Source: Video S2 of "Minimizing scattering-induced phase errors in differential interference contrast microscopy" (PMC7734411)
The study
The authors add a quarter-wave plate to a differential interference contrast (DIC) microscope with a polarization camera, which records four polarization angles at once, to measure optical phase in living, light-scattering tissue.

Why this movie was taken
It is a demonstration on a living, recently hatched medaka fish, about 4 mm long, seen in a horizontal section. No dye or genetic label is mentioned; grey levels come from the DIC phase measurement, not fluorescence. One field (about 300 µm) cannot hold the fish, so fields were filmed one after another at 17 Hz, moving the fish between them, and stitched into one mosaic. Neighbouring tiles were therefore not recorded at the same time, and motion may not match across their edges. Original sampling 0.75 µm per pixel; scale bar 500 µm. No clock is printed; playback speed is not stated.

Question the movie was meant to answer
What movement can be seen inside the living fish, and in which parts of the body?

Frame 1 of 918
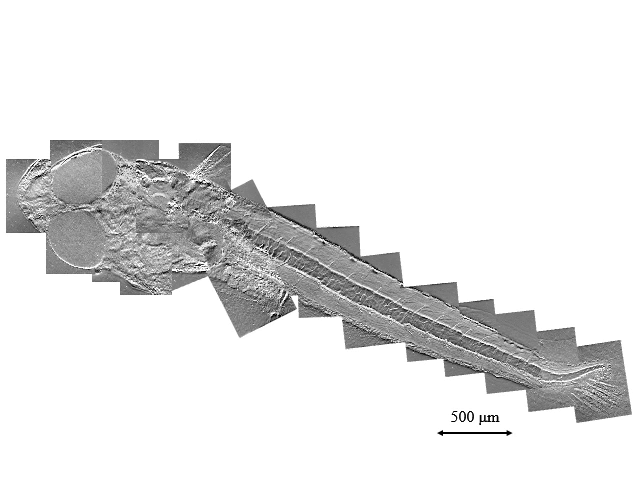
A newly hatched medaka larva has to circulate its own blood, ventilate and move food along its gut while still finishing its remaining yolk. Its small, translucent body lets transmitted light reach organs working in place. Contrast here comes from gradients in optical path where membranes, fibres and fluids differ in refractive index, so the movie can ask which tissues move: beating heart muscle, flowing blood cells, contracting gut or skeletal muscle, and fins. In other teleost larvae, the heart lies ventrally behind the head and sends blood through the gills into the dorsal aorta, with venous return beneath it.

At the start, the larva is well formed and not visibly damaged. Both eyes are large, and their featureless interiors probably reflect light-absorbing pigment rather than empty tissue. Behind them lie the dense tissues of the head, and a thin pectoral fin stands away from the flank. The notochord, the hydrostatic rod that stiffens the body, runs down the trunk between bands of muscle; the fine cross-lines within it are probably walls of its vacuolated cells. Its tip bends upward at the tail, above slender fin rays. The coarse bulge below the anterior trunk is probably gut and residual yolk. One frame cannot show heartbeat or flow, and separately recorded fields cannot establish timing between organs.

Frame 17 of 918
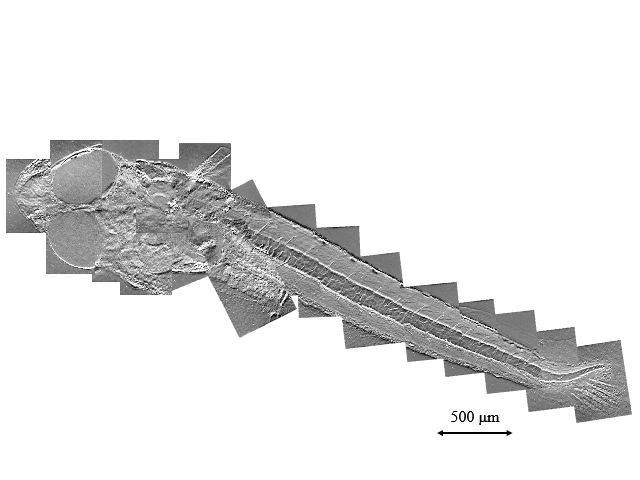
The larva is already circulating blood while its trunk lies still. Along the ventral edge of the trunk muscle a granular stream shifts with every recorded image. It moves headward, so this is the main axial vein returning blood from the tail, at roughly 0.15 to 0.3 mm/s. Finer flickering lines cross the muscle at regular intervals, as intersegmental vessels would, and others loop among the caudal fin rays. Moving blood cells alter the optical path, which is why unlabelled blood shows here.

A rounded organ on the ventral side of the head, behind the eye opposite the visible fin and just ahead of the gut bulge, changes its internal folds in place. Its position suits the heart, though 17 frames hold less than one full cycle. The pectoral fin swings and twists about its fixed base; in other fish larvae such strokes stir water along the skin, a main site of oxygen uptake (PMC4097112). The snout tissue shifts by a few micrometres. The notochord and muscle hold their shape, so none of this is swimming.

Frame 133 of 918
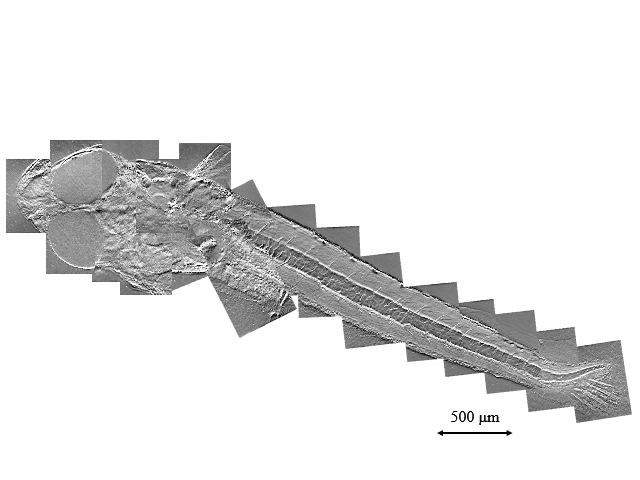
The larva's probable heart beats about four times in this interval of roughly 2.3 s. Within the rounded ventral organ ahead of the gut bulge, a paired bright and dark fold appears, lasts a few images and vanishes again about every 0.6 s. Regular return in place is what a contracting chamber gives, and its site favours heart over jaw or gut. Blood keeps streaming headward in the trunk vein and around the loops among the tail-fin rays.

The pectoral fin takes a quite different pose in nearly every recorded image, swinging forward and back and ending raised, with its broad face and several internal lines in view. Strokes are therefore faster than this recording can follow. The snout alternates between a fuller and a drawn-back outline, consistent with jaw or mouth-floor movement. The caudal fin field gives a brief jolt near frames 95 to 107, with under 2 µm of displacement, either a small twitch or a disturbance of the mount; blood flow there goes on. The dense clump farther back, beside a smooth-walled space, keeps its shape.

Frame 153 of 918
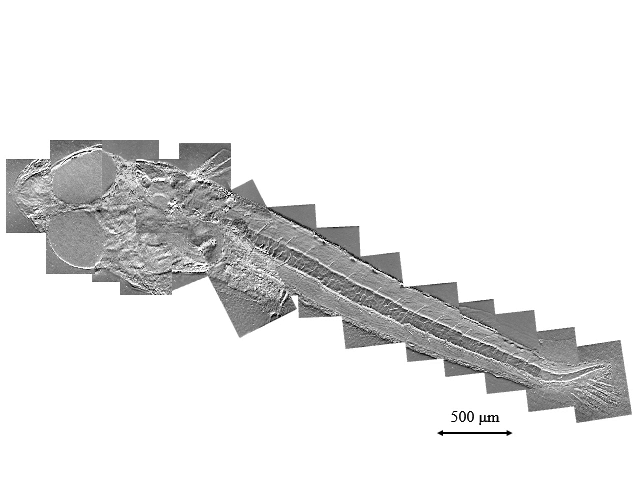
The larva swings its pectoral fin from a raised pose back toward the flank while its trunk muscle rests. At the end the blade lies lower, with several diverging internal lines, as if its face has turned while it sweeps back. These 20 frames span about 0.4 s and only seven recorded images. Neighbouring images already differ as much as distant ones, so strokes are undersampled and a cycle cannot be counted. Zebrafish larvae beat these fins near 30 times a second (PMC4097112), and a comparable rate here would be hidden by 17 Hz recording.

The snout tissue moves by about 6 to 7 µm toward a fuller, forward position, consistent with the jaw or mouth floor relaxing. Its timing cannot be matched to the fin's, since those fields were filmed separately. The rounded ventral organ completes less than one beat. Blood still streams headward in the trunk vein, and the notochord and tail stay straight.

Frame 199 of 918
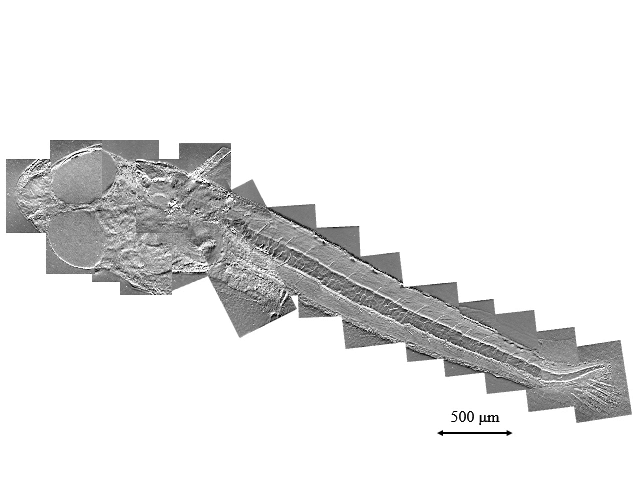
The larva's fin, mouth and probable heart keep working without trunk muscle. The pectoral fin comes forward again from its swept-back pose and ends as a slim, almost parallel-sided strip with a blunt tip. A real change in blade width this fast is unlikely, so the fin has probably twisted nearly edge-on about its anchored base.

The snout tissue withdraws again by about 6 µm, with cleaner margins around a dark recess while the eyes hold position, as expected if the mouth keeps opening and closing. In the rounded ventral organ ahead of the gut bulge, the internal fold appears and vanishes one or two times in this 0.9 s, continuing the earlier rhythm. The dense clump farther back does not share it and keeps its outline, so it is not the beating chamber. Blood runs on in the trunk vein and in the loops between the tail-fin rays. The notochord and tail remain straight.

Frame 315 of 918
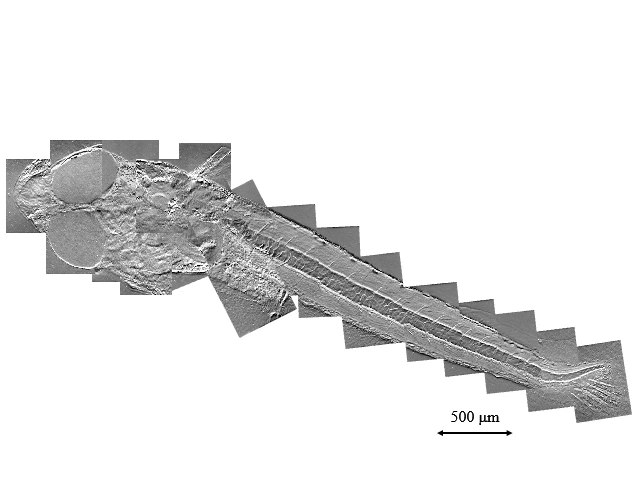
The larva's probable heart runs through three or four more beats in about 2.2 s, while the body rests. The internal fold of the rounded ventral organ keeps coming and going about every 0.6 s, too regular and too local for shifts of the whole head. Blood cells stream headward through the ventral trunk vein at a fairly steady pace. A steady venous return is expected once the arterial pulse has been damped in small vessels, though no clear pulse was resolved in the vein either way.

The pectoral fin changes pose from one recorded image to the next and happens to end as a narrow, blunt-tipped strip, much as it began; matching endpoints here are chance samples of a fast stroke. The snout draws back and then moves part of the way forward, consistent with jaw or mouth-floor movement. Both eyes hold their positions, so no eye turn is seen. The clump farther back keeps its shape, and the notochord and tail stay straight.

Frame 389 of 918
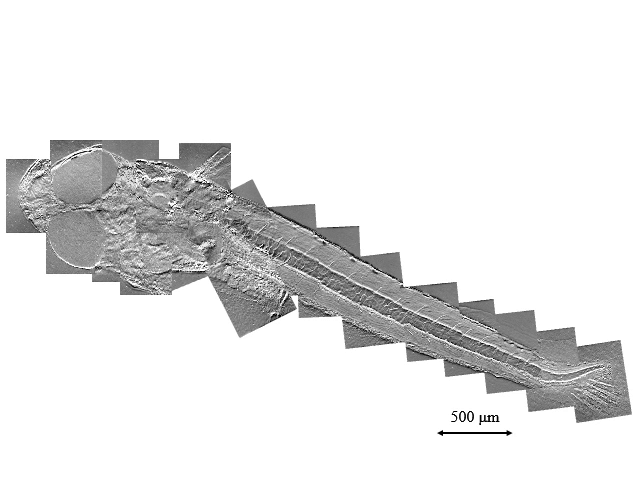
The larva keeps its pectoral fin and mouth region active while its trunk muscle stays quiet. The fin ends as a narrow, blunt-tipped strip from its fixed base; its poses between are scattered samples of strokes faster than the recording. In zebrafish larvae, the pectoral fin motor pool lies in the hindbrain and anterior cord region, and the fins can beat without the body axis, though this is uncommon (PMC7607007, PMC4097112). Similar separate control probably lets this larva stir water along its skin without swimming.

The snout first fills forward, then draws back by about 3 µm with a larger sideways shift of its tissue, consistent with a ventilatory or jaw stroke. The rounded ventral organ beats on, two or three times in this 1.4 s, and blood streams headward in the trunk vein. The clump farther back keeps its outline. Its field restarts its clip near frame 319, so small texture changes after that repeat earlier ones. The notochord and tail stay straight.

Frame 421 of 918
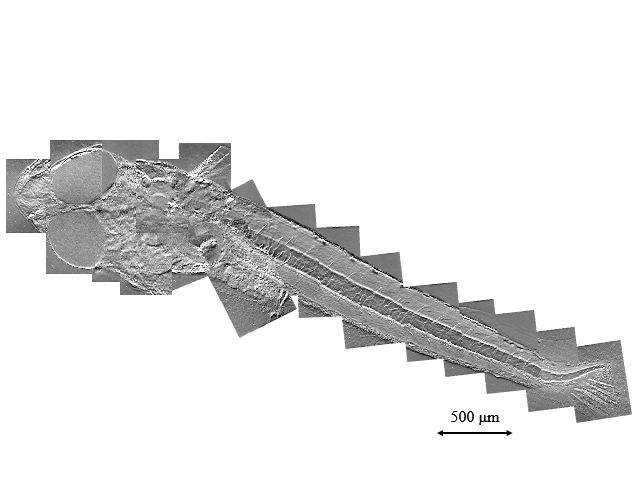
The larva's mouth region moves back once more and then forward. The snout tissue is still drawn back near frame 409 and has begun to fill forward by the end, probably as the jaw or mouth floor relaxes. The pectoral fin keeps stroking and ends raised and fairly broad, with margins that spread toward a clear tip; about 0.6 s of undersampled strokes cannot be counted.

The rounded ventral organ completes about one beat, its fold vanishing and returning in place. It sits ahead of the gut bulge on the ventral side, where a teleost heart lies. The head is seen with both eyes, but the tail looks nearer to side-on, so the body is probably rolled or twisted between them, which could bring a ventral organ into this plane. The compact clump farther back, beside its smooth-walled space, holds its outline while this happens. Blood continues headward in the trunk vein, and the trunk muscle and notochord stay still.

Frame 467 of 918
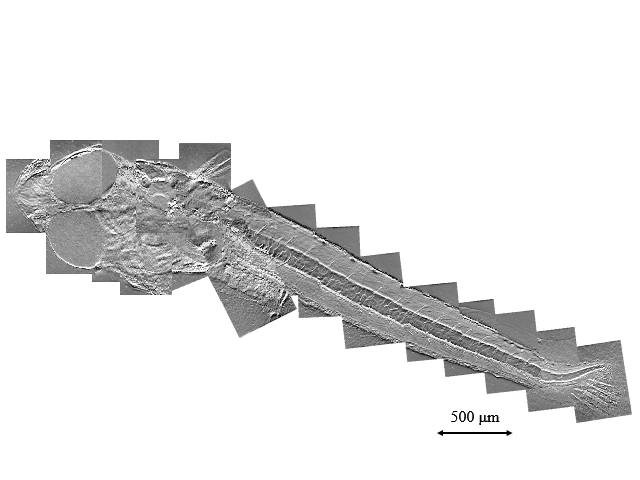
The larva's snout fills forward while its probable heart beats on. The tissue around the mouth moves forward over about 0.9 s to its most advanced position, completing the return begun last time and probably reflecting a relaxing jaw or mouth floor. The pectoral fin goes from a raised pose to one swept back toward the flank, fanned, with several fine lines inside it. Those lines are probably folds or the fibrils that stiffen a larval fin fold.

In the rounded ventral organ ahead of the gut bulge, the bright and dark fold stands out near frames 433 to 439, has faded by 451 and is absent at 457 to 463. This is most of one beat, with the organ's outer boundary staying nearly in place, so wall or internal folds move more than the whole organ does. The clump farther back shows no such cycle. Blood streams on in the trunk vein, and the notochord and tail stay straight.

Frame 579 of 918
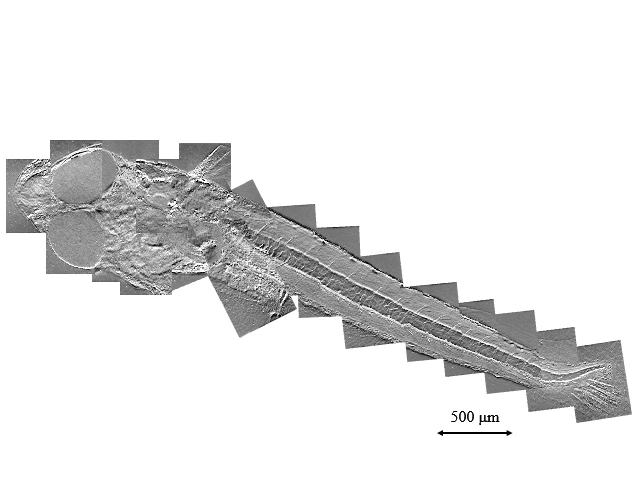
The larva's probable heart keeps an even beat, three or four times in about 2.2 s, near 97 per minute. The fold inside the rounded ventral organ returns to the same shape each time; its clip restarts near frame 503, so one seam interrupts the sequence. The texture of the gut and yolk bulge, filmed in another field, carries a rhythm of the same frequency, whereas the eye interiors do not. A pulse shared by separate fields supports a heartbeat over jaw or gill-cover pumping, though cardiac muscle is not labelled. Adult medaka at 25 °C run faster, about 137 per minute (PMC9803310).

The compact clump farther back stays the same dense, angular body throughout, beside its smooth-walled space. It may belong to the swim bladder or foregut, but nothing here identifies it. The fin goes from swept back to raised with a blunt tip. The snout draws back briefly near frame 493 and then fills forward. The trunk muscle and notochord stay still.

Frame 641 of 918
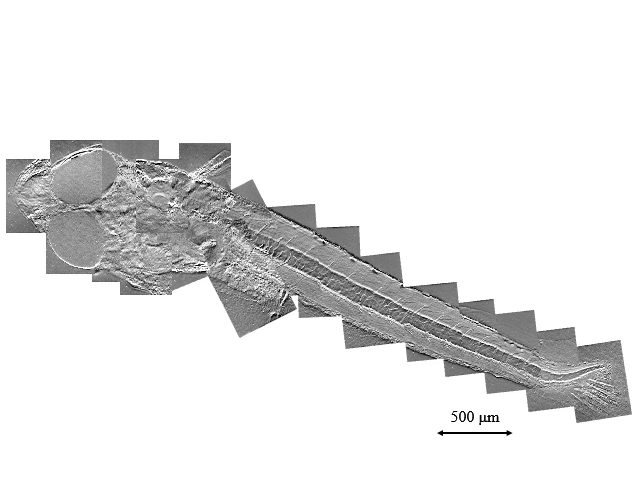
The larva's probable heart continues at the same beat, about twice in this 1.2 s, in the rounded ventral organ ahead of the gut bulge. Since its clip restarted near frame 503, these beats are a second showing of earlier ones, so their steadiness is not new evidence. The inner-ear-like ring behind one eye holds its place, although texture in that field carries a weak rhythm at a similar frequency, as a pulse in nearby vessels or tissue would give. The compact clump farther back again keeps its outline.

The pectoral fin ends swept back, with internal lines showing as its face turns. The snout is fully forward at first, then jumps to a drawn-back state near frame 585, where its clip returns to its beginning; that jump is a seam and not a jaw stroke. It then drifts forward as before. Blood keeps moving headward in the trunk vein, while trunk muscle and notochord remain still.

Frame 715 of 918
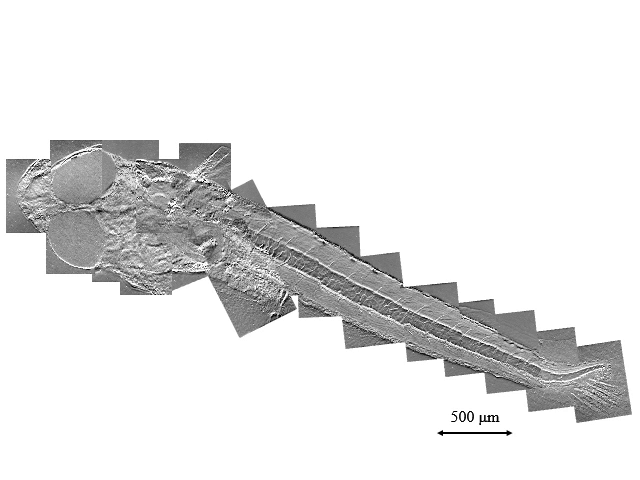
The larva's working organs run on without any change of state. The rounded ventral organ, the probable heart, beats two or three times in this 1.4 s, its fold coming and going in place. The compact clump farther back neither fills nor shrinks; it keeps the same dense outline beside its smooth-walled space, so it shows no filling phase.

The pectoral fin goes from swept back to a raised blade with a clear blunt tip. Its clip restarts near frame 645, as the snout's did earlier, so both now repeat strokes already seen: the snout goes from a fuller front to a drawn-back one. In the caudal fin, the rays and blood loops show small jerks near frames 684 to 709, under 2 µm, before that clip also returns to its start near 711. They could be slight tail twitches or mechanical disturbance. Blood streams on through the trunk vein. The trunk muscle and notochord remain still, so the larva is not swimming.

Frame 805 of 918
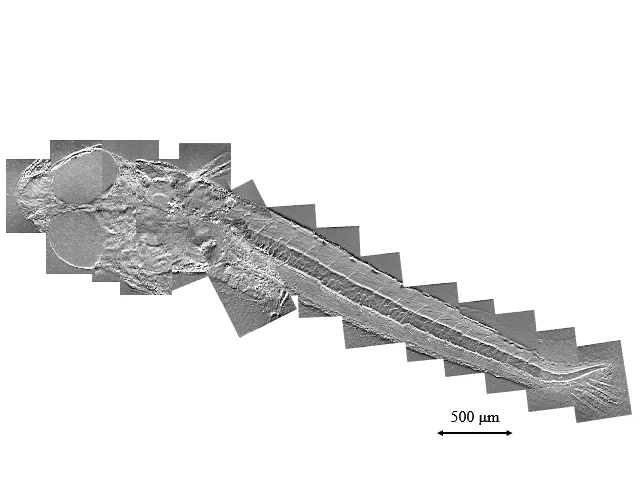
The larva's mouth region makes a clear forward and backward movement. The snout fills forward soon after frame 715 and draws back again by about frames 765 to 805, consistent with the jaw or mouth floor; this replays the stroke of frames 131 to 221, because that clip has restarted. The pectoral fin, also in a repeat, changes pose from image to image and ends swept back and fanned, with several internal lines.

The probable heart beats about three times in 1.7 s within the rounded ventral organ. The compact clump behind it holds one shape, so nothing here suggests it ejects or receives blood. Blood cells keep streaming headward in the vein beneath the trunk muscle and circling between artery-like and vein-like limbs of the loops among the tail-fin rays. The brief jolt of the caudal fin starts again near frame 805, as in its first showing. The inner-ear-like ring, trunk muscle and notochord hold their places.

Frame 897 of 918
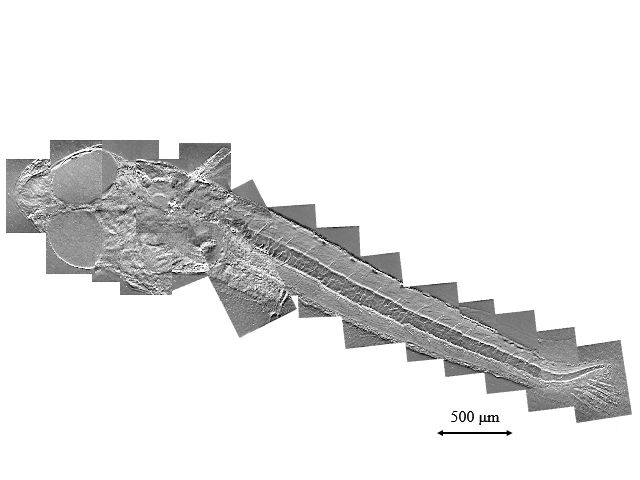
The larva's fin, mouth, heart and circulation keep working while its trunk muscle stays quiet. The pectoral fin goes from a swept-back, ray-lined pose to a slim raised strip with a blunt tip, again by strokes too fast to follow. The snout begins drawn back and moves forward in steps, another repeat of an earlier stroke.

The rounded ventral organ beats about three times in this 1.8 s; its fold is absent near frame 829, strong at 837 to 845 and gone by 853. The compact clump farther back shows no cycle. The caudal fin's short jolt, near frames 805 to 817, is the replay of the one at 95 to 107, after which blood goes on flowing in the loops among the rays.

The coarse gut and yolk bulge shows no clear travelling contraction, only texture that shimmers partly in time with the heartbeat. The notochord stays straight. Visible activity is therefore not confined to the head: blood moves along the whole body.

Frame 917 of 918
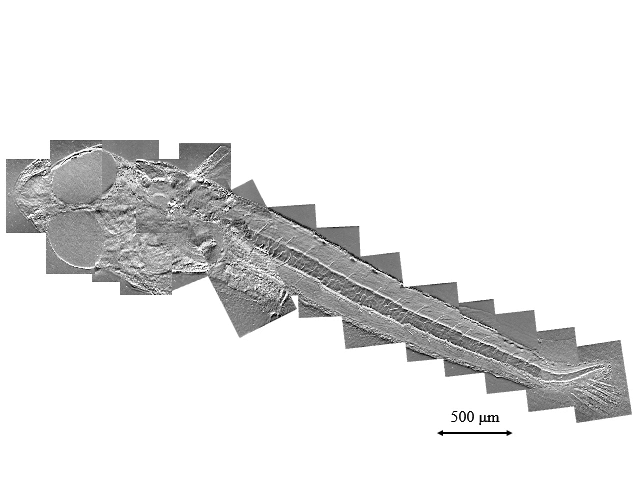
The larva ends the movie as it has spent it, with trunk muscle at rest and blood moving through the length of its body. In these last 0.4 s the pectoral fin keeps a raised pose with a blunt tip at the sampled moments, the snout moves slightly forward, and the probable heart passes through less than one beat. The compact clump behind it is unchanged.

The eyes, inner-ear-like ring, notochord and tail hold their positions, and the gut and yolk bulge shows no travelling wave. Across the movie, the best-supported movements are blood streaming headward in the trunk vein, pectoral fanning, the regular beat of the rounded ventral organ at about 1.6 per second, and smaller shifts at the mouth. Valves were not resolved, and the organ's identity as heart rests on its site, its rhythm and the matching rhythm elsewhere. In fish larvae these activities can together serve gas exchange, but separately filmed fields, each repeating on its own cycle, cannot show that they are coordinated.

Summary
The newly hatched larva pumps blood through its whole body, fans a pectoral fin and moves its mouth while its trunk muscle rests. Each recorded image fills about three movie frames, so at 17 Hz the movie covers about 18 s. Each field repeats on its own cycle, from about 6 s behind the head to 15 s in some trunk fields, so many later events are replays. Blood streams headward in the vein beneath the trunk muscle throughout, at about 0.16 mm/s near the tail fin and about 0.3 mm/s farther forward, with flickering intersegmental vessels and loops among the tail-fin rays. A rounded ventral organ ahead of the gut bulge, probably the heart, beats about 1.6 times a second, near 97 per minute. The pectoral fin sweeps and twists about its base, with a new pose in almost every image. The snout moves forward by frames 153 and 467 (3 and 9 s) and draws back near 217 and 389 to 409 (4 and 8 s). The tail fin jolts briefly near frames 95 to 107 (2 s). The notochord and trunk stay straight.

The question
The movie answers this well. Blood moves in the axial vein, intersegmental vessels and tail-fin loops; the probable heart beats beside the throat; the pectoral fin strokes; and the snout shifts by several micrometres. The same 1.6 Hz rhythm appears in the separately filmed gut and yolk bulge but not in the eye interiors, which supports a heartbeat. The dense clump farther back keeps its shape and is not the beating chamber. I saw no trunk bending, swimming stroke, eye turn or travelling gut wave. Fin rate is not measurable, because poses change completely between images. Separate, repeating fields cannot show timing between organs.

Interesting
Unlabelled blood can be followed from the tail-fin loops into the trunk vein, and it flows faster farther forward. This could reflect tributaries joining the vein, a narrower channel there or a more central focal plane. I am confident of the direction, less so of the speeds. Tracking labelled blood cells at higher frame rate, with vessel widths, would test this.

The beat of about 97 per minute is slower than the 137 reported for adult medaka at 25 °C (PMC9803310). Temperature, age or mounting could explain this. My confidence in the rhythm is high and in its cardiac origin good. A heart-muscle reporter and a known water temperature would settle both.

The pectoral fin works without trunk bending, perhaps to stir water along the skin, as proposed for zebrafish larvae (PMC4097112). I am confident of the separation in posture, not of its purpose. Filming at several hundred images a second, with beads beside the skin at different oxygen levels, would give the stroke rate and test the purpose.

